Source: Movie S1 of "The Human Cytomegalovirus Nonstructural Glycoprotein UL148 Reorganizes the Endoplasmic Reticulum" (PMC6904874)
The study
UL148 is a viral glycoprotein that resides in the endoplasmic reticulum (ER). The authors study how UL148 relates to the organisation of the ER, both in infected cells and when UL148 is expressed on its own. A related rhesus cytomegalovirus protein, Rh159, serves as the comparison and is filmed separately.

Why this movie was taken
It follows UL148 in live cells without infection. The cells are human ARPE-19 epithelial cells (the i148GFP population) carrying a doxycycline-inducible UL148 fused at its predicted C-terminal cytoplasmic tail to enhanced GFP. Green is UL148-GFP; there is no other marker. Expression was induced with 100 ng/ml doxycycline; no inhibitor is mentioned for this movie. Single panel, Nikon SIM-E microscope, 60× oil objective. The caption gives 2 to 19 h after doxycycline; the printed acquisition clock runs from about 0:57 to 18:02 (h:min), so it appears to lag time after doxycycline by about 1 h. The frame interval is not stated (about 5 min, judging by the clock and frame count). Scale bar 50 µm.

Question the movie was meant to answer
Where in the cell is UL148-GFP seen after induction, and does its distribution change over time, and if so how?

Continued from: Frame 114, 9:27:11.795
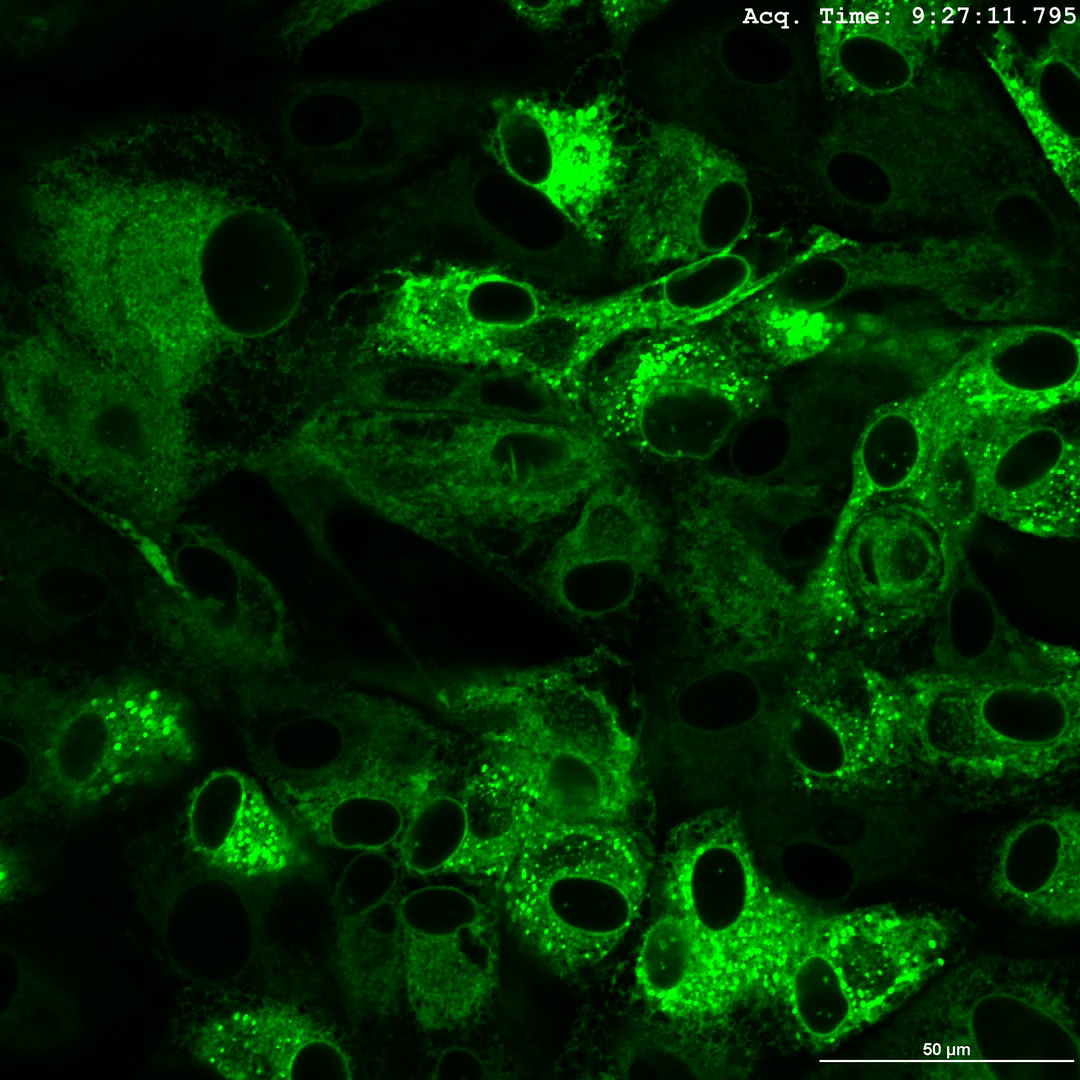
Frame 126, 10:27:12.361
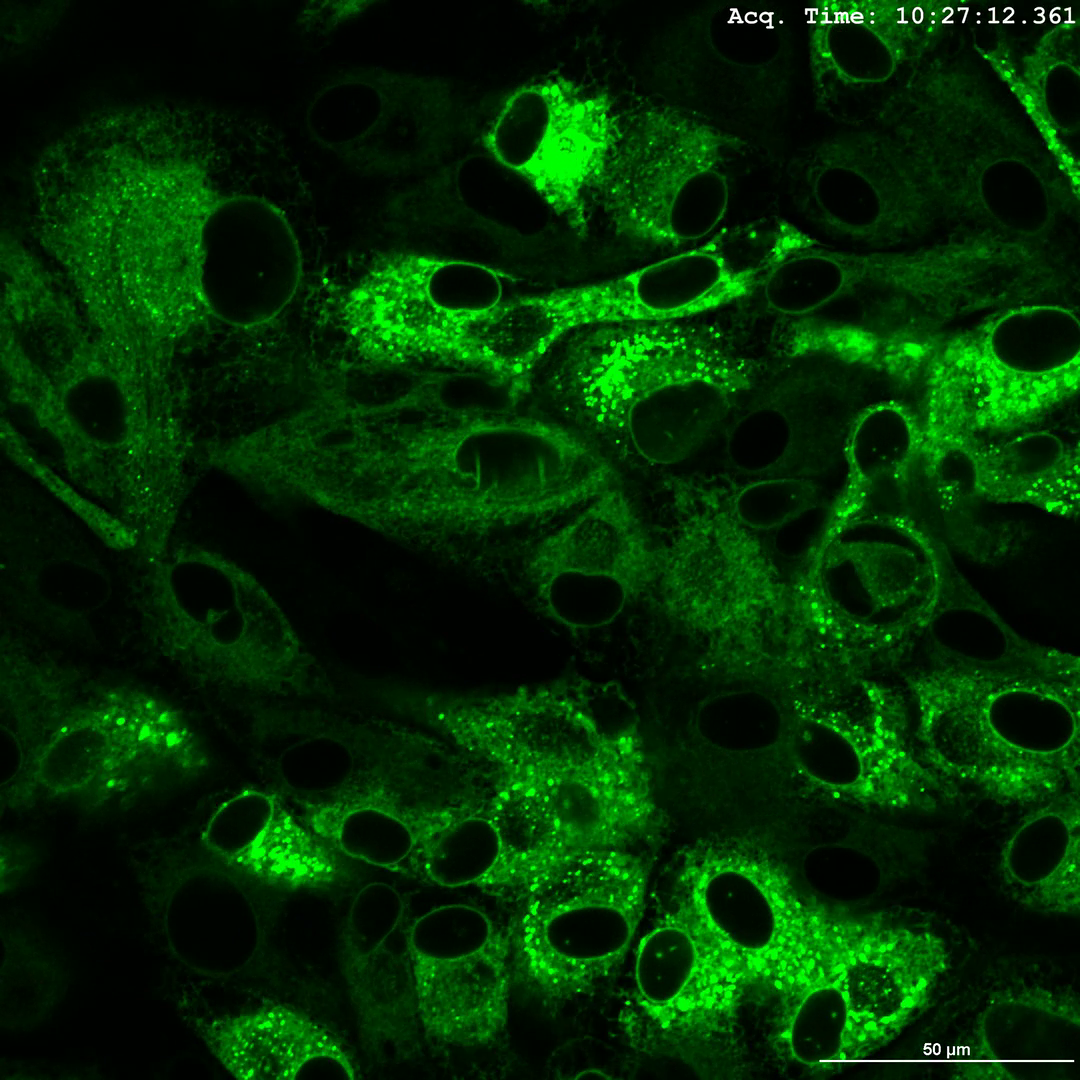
UL148 keeps adding to its clusters, and where these sit follows the shape of the cell as much as their own growth. The compact mass near the lobed nucleus stays in place for about 40 minutes, then over the last 20 shifts roughly 8 µm away from that nucleus, toward the bright cell near the right edge, while it dims and loosens into a string of patches. A faint strand with blurred bodies links it to that cell. The mass therefore probably lies in a process of the bright cell, and the process is pulling back and carrying its bodies along. Because it also blurs, the loosening cannot show on its own that the bodies had separated. Beside the lobed nucleus itself, bodies crowd toward one side but many stay distinct.

The pair of cells just above becomes brighter and more densely beaded, and the upper-right cell gains large patches, so synthesis still appears to exceed loss. Their nuclear rims persist, showing that a continuous ER pool remains. The moderately expressing cell beside the upper-centre cluster now develops foci in its meshwork. Even the large upper-left cell shows fine puncta, which may mark late clustering, although sharper focus could also reveal them. That would favour delayed onset over outright resistance.

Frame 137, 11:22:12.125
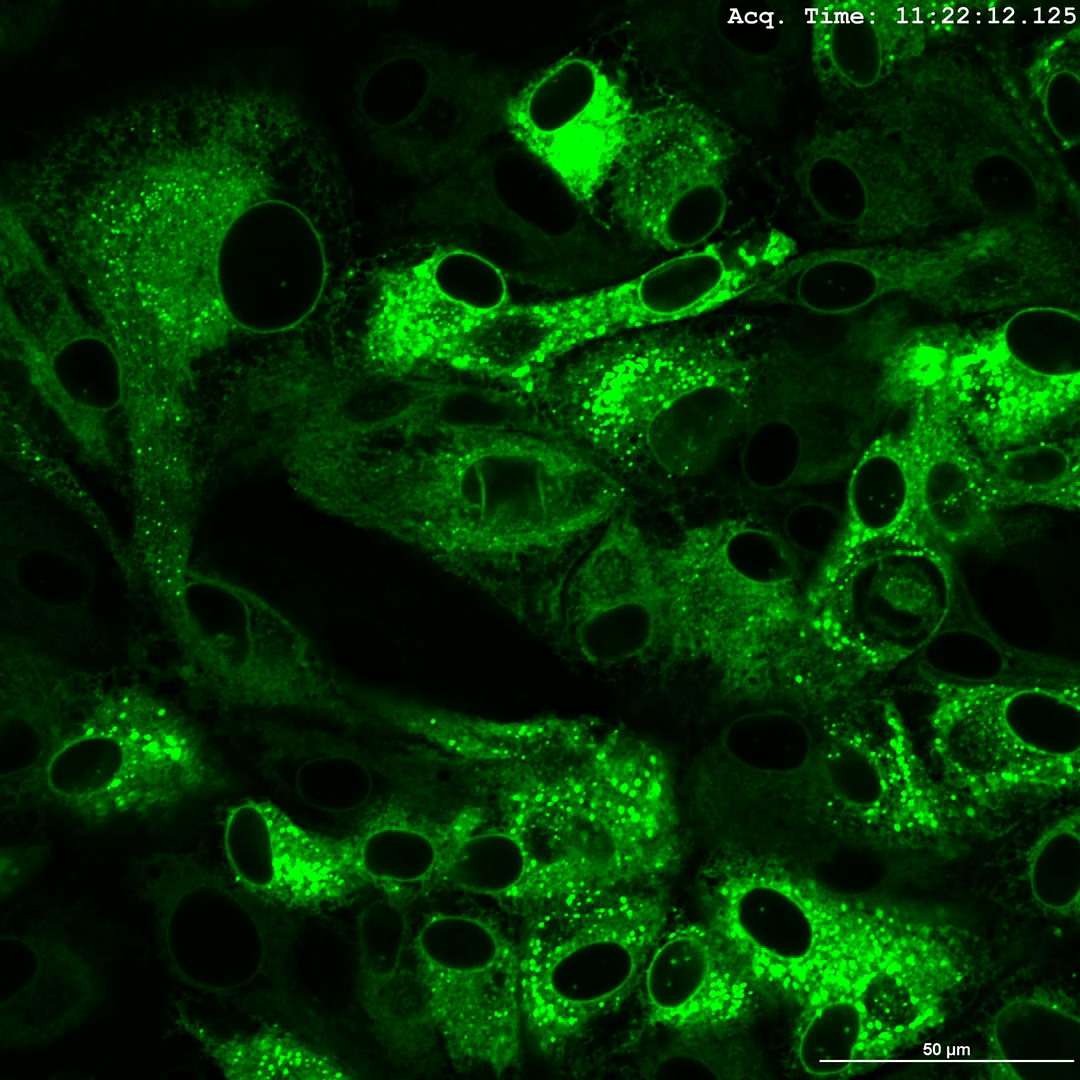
UL148 bodies are still growing and crowding while the protein keeps occupying the wider ER. The string that had moved off from the lobed nucleus packs into a compact mass again within about 20 minutes and continues toward the bright cell near the right edge, a further 12 µm or so by the end. It travels steadily at about 0.2 µm per minute, far slower than motor-driven runs of single organelles known from other work. Retraction of a cell process that carries the whole group is therefore the likelier cause, though the individual bodies inside the mass cannot be resolved.

Below centre, bodies become larger and rounder, especially along the cell's outer margin. Growth could come from recruitment of UL148 out of the surrounding ER or from merging, which this interval cannot separate. In the neighbour to the right, bodies line up in a column along one side as the nucleus partly leaves focus. The large upper-left cell now has more, brighter puncta extending into its tapered process, strengthening the case for delayed clustering. The left-hand cell's nuclear rim is clear again, supporting the earlier correction that its ER pool was not exhausted.

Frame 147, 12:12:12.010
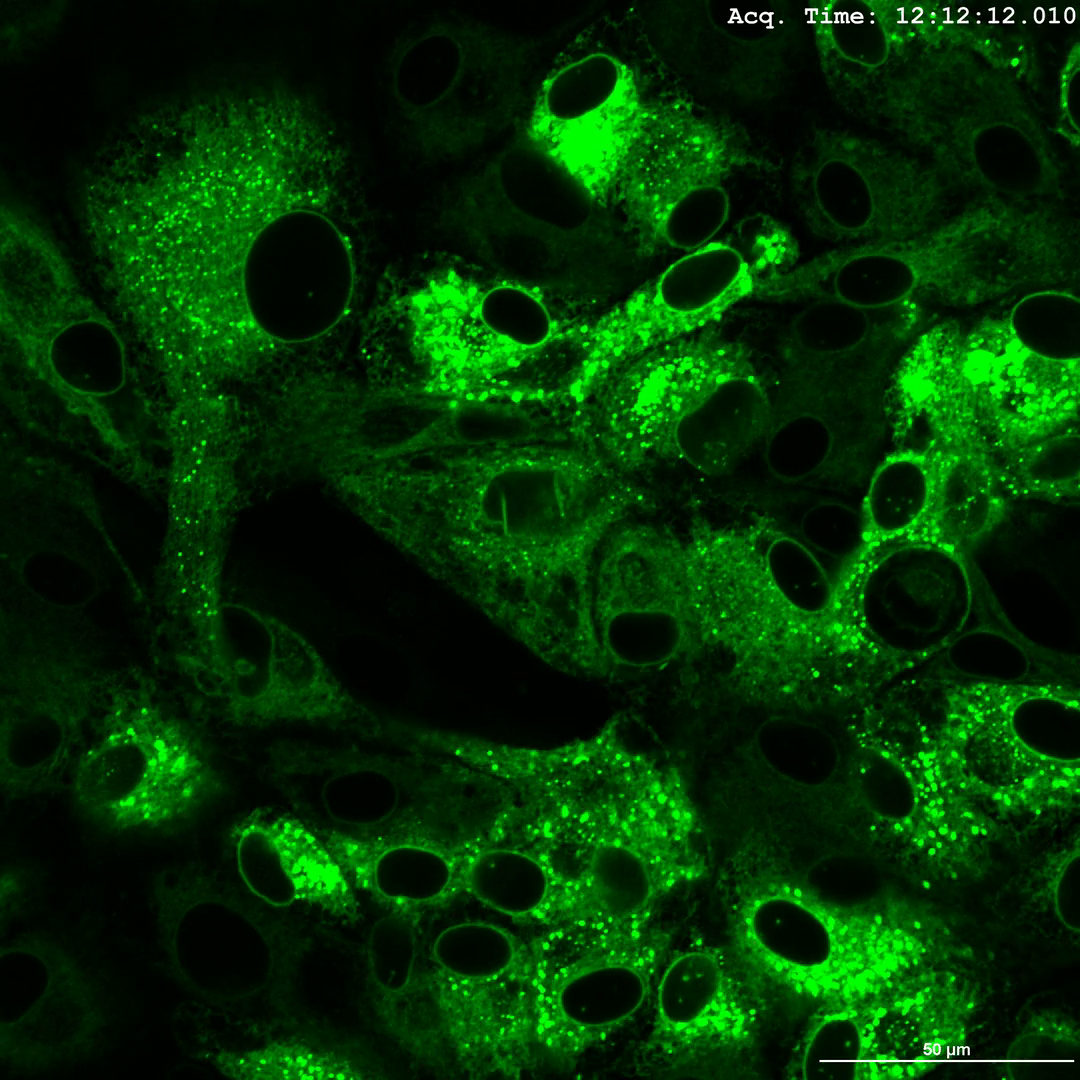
UL148 is now clustering in the cells that lagged furthest, while the bodies in early-clustering cells coarsen. The large upper-left cell fills with brighter puncta over the 50 minutes, and several beads now sit along its nuclear rim. Some clusters therefore lie in or against the nuclear envelope, as expected if they form within continuous ER, although this resolution cannot exclude vesicles touching it. Gradual brightening makes delayed onset more convincing than a focus effect alone. The dimmer cell with the folded nucleus also gains fine puncta, so any concentration threshold must be local or differ between cells.

The engulfed cell near the right edge is losing its UL148: its signal falls to about a third, while the wall of the surrounding vacuole and the host's nearby nuclear rims stay sharp. It is probably dying and being degraded, although acid could also quench the GFP; in other cells, vacuoles around engulfed cells stay at stable pH while the inner cell lives and later acidify sharply (PMC7822940). In the brightly beaded pair, bodies become coarser and line the lower margin, while a thin peripheral network persists around the left-hand cell's dense mass. Near the lower-right nucleus, bodies draw into a denser group; in the right-hand cell, the earlier column spreads out again.

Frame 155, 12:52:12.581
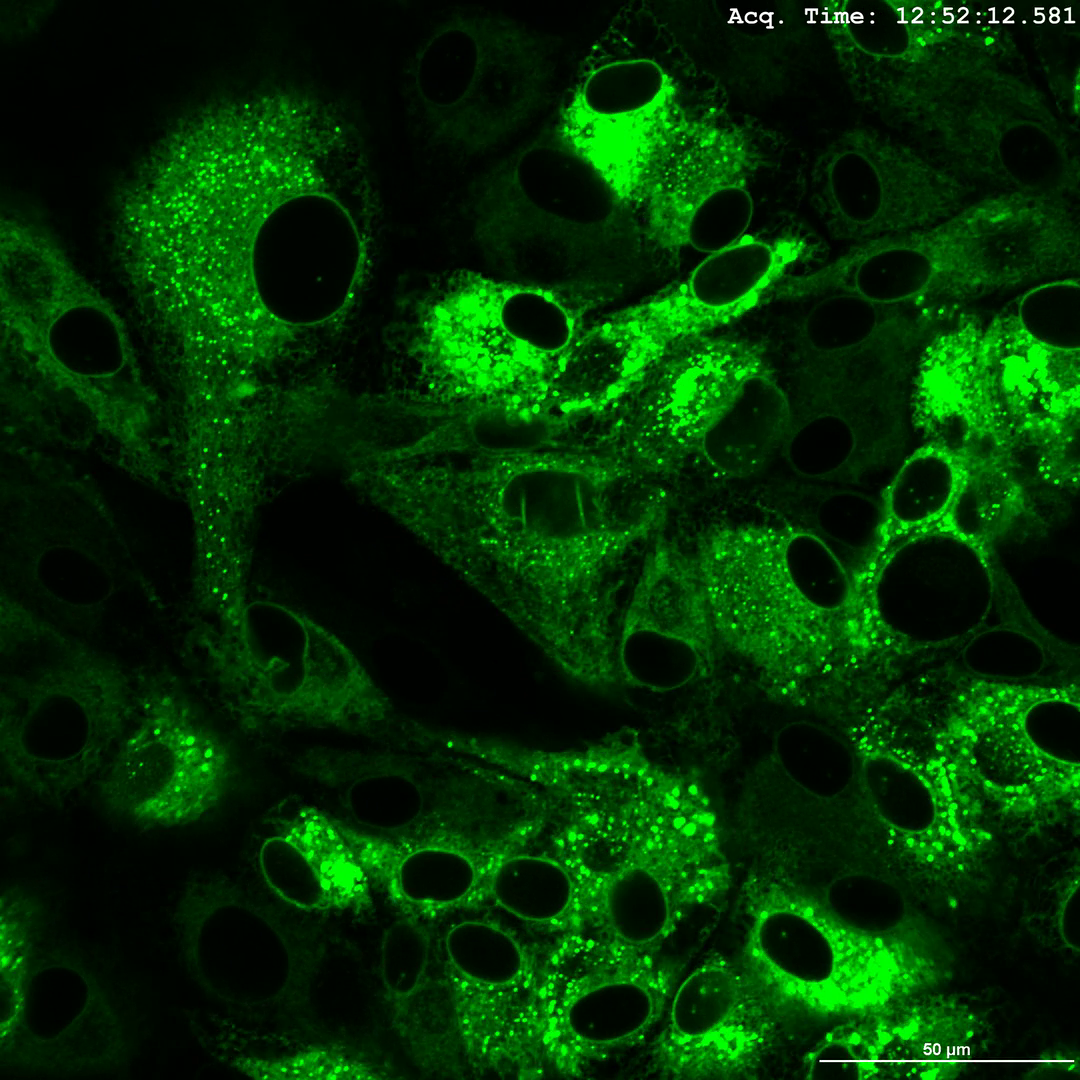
UL148 continues to build up in clusters while the cells carrying them change shape, so much of this interval is rearrangement of existing bodies. At the end of the brightly beaded elongated cell, a rounded, cluster-filled protrusion narrows and draws back toward the nucleus over about 30 minutes. UL148 bodies probably move with the ER and cytoplasm as the cell retracts, rather than gathering by themselves. Next to it, the left-hand cell's mass becomes rounder and fuller around its nucleus. Near the right edge, the last signal of the engulfed cell fades, leaving an almost empty vacuole about 22 µm across whose wall is still sharp.

Below centre, larger round bodies crowd the outer margin, and the cell with the folded nucleus gains more distinct puncta, consistent with continuing late clustering. The two lines across that nucleus persist, as expected for stable envelope folds containing ER-continuous membrane. The large upper-left cell narrows but keeps its many small puncta. On its nuclear rim, the upper pair of beads is gone within about 20 minutes, whereas one lower bead stays against the rim throughout. The first were probably passing contacts; the second could be a cluster in the envelope or a body held beside it.

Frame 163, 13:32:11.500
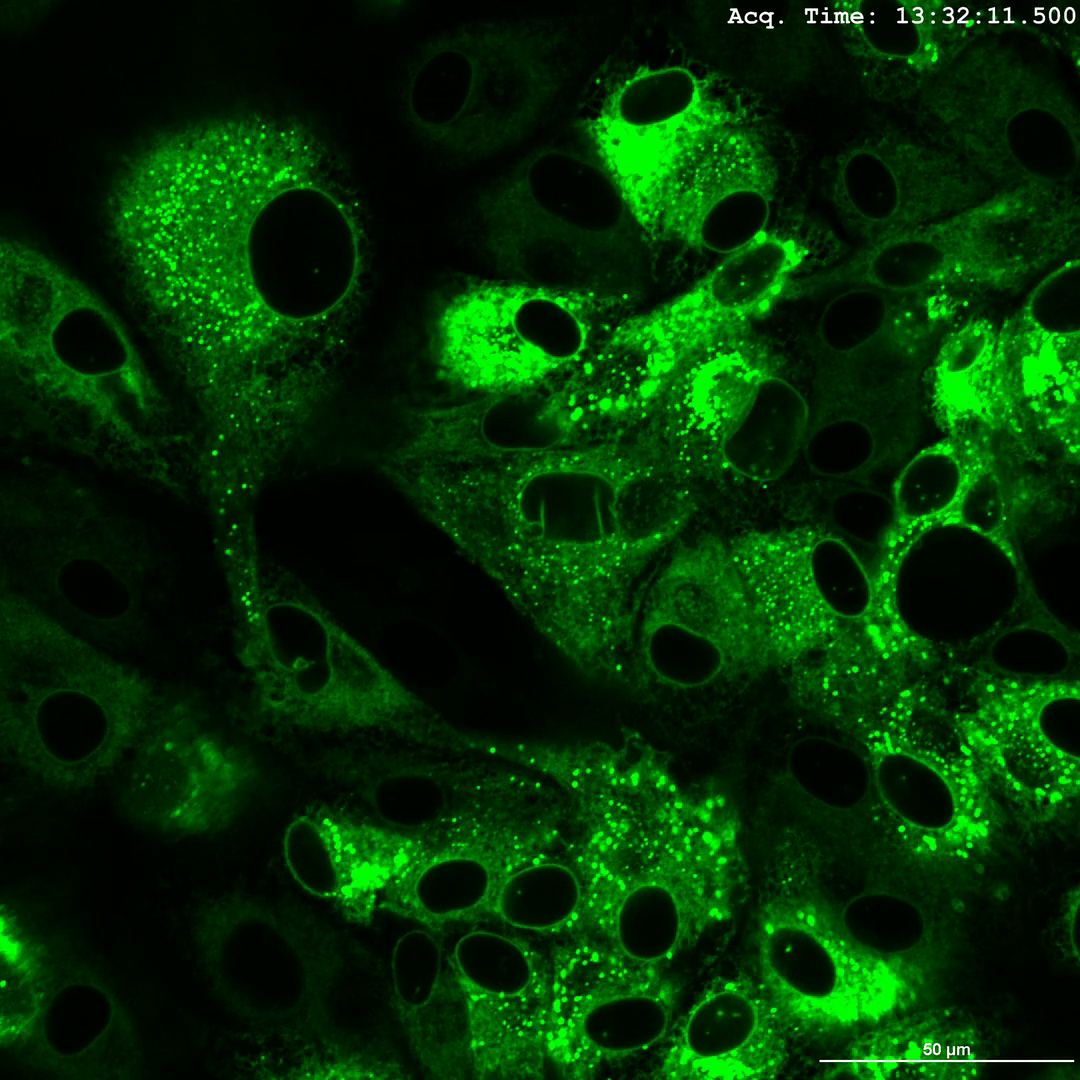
UL148 has largely finished redistributing in the early-clustering cells, and over these 40 minutes its bodies are mostly moved about within the ER rather than newly made. Beside the lobed nucleus, a broad patch draws into a crescent that hugs the nuclear edge, with separate bodies still visible around it. This fits movement along the cytoskeleton or crowding as the cell changes shape. In the neighbouring elongated cell, the nearly continuous lower border opens into scattered, distinct beads, again arguing against complete fusion, although its hazy nucleus shows that the focal plane has shifted there.

The large upper-left cell's tapered process thins and loses much of its diffuse signal, while puncta remain along it, probably because ER and cytoplasm withdraw toward the cell body. The lower-left cell dims progressively and its sharp bodies blur; it is more likely leaving focus than degrading UL148. Below centre, round bodies stay separate, and nuclear rims and fine peripheral networks persist in many cells, so clusters still coexist with a continuous ER pool.

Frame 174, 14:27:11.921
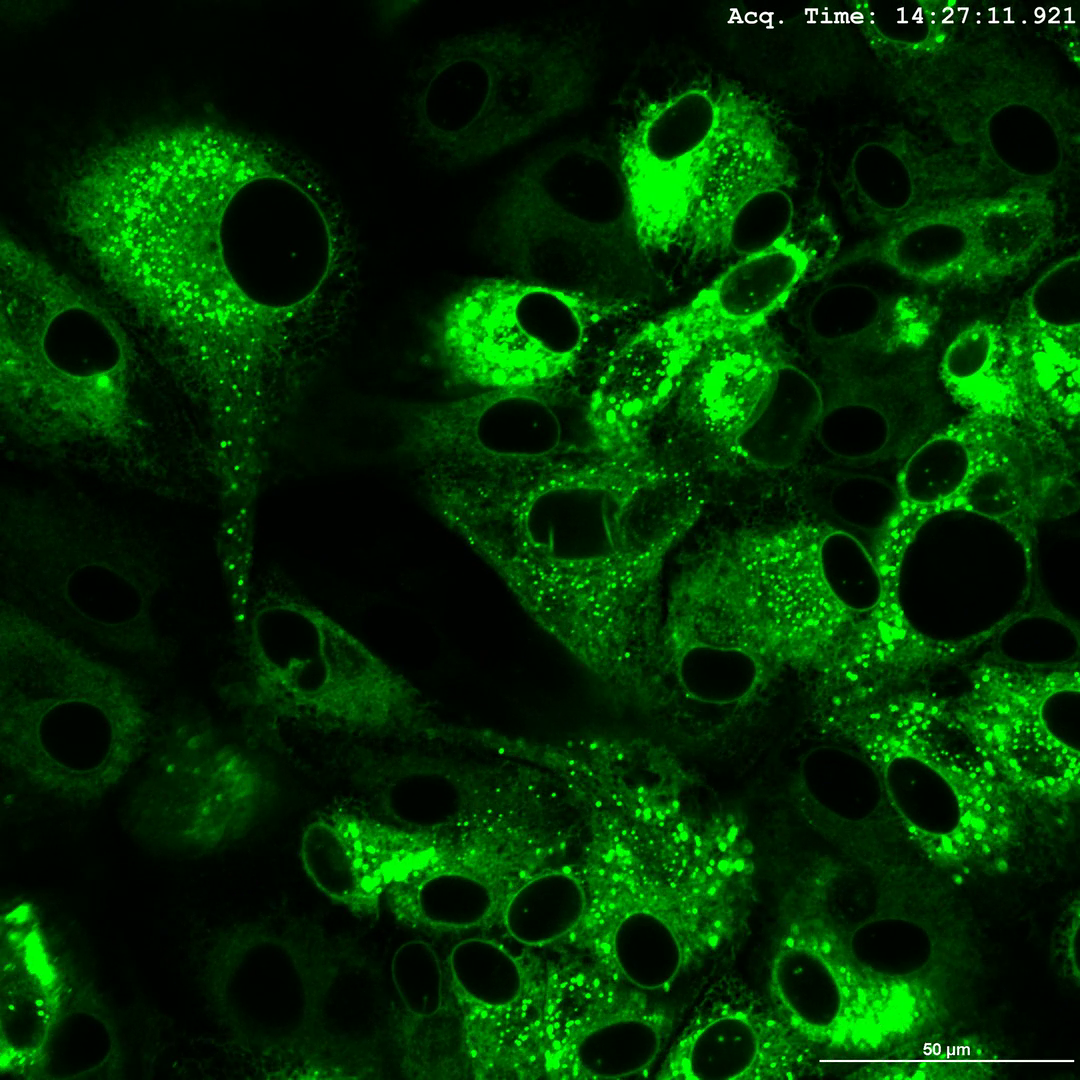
UL148 bodies in early-clustering cells are still mainly being repositioned, increasingly toward compact sites beside nuclei. Next to the lobed nucleus, the crescent closes into a rounder mass and the facing nuclear edge becomes more indented. In the dim cell to its right, loose puncta gather over about 45 minutes into a tight rosette. Converging on one juxtanuclear site would fit microtubule transport toward the centrosome, as for Golgi, lysosomes or aggresomes in other systems, but cell contraction could look similar and no marker tests this.

In the elongated cell, bodies spread around a darker oval region, so they do not all converge. Its nuclear rim sharpens again, confirming that the earlier haze was focal. Puncta become brighter and more numerous in the granular cell beside the emptied vacuole, so clustering continues in lagging cells. The large upper-left cell shifts away from its tapered process, which thins further while keeping its puncta, consistent with retraction.

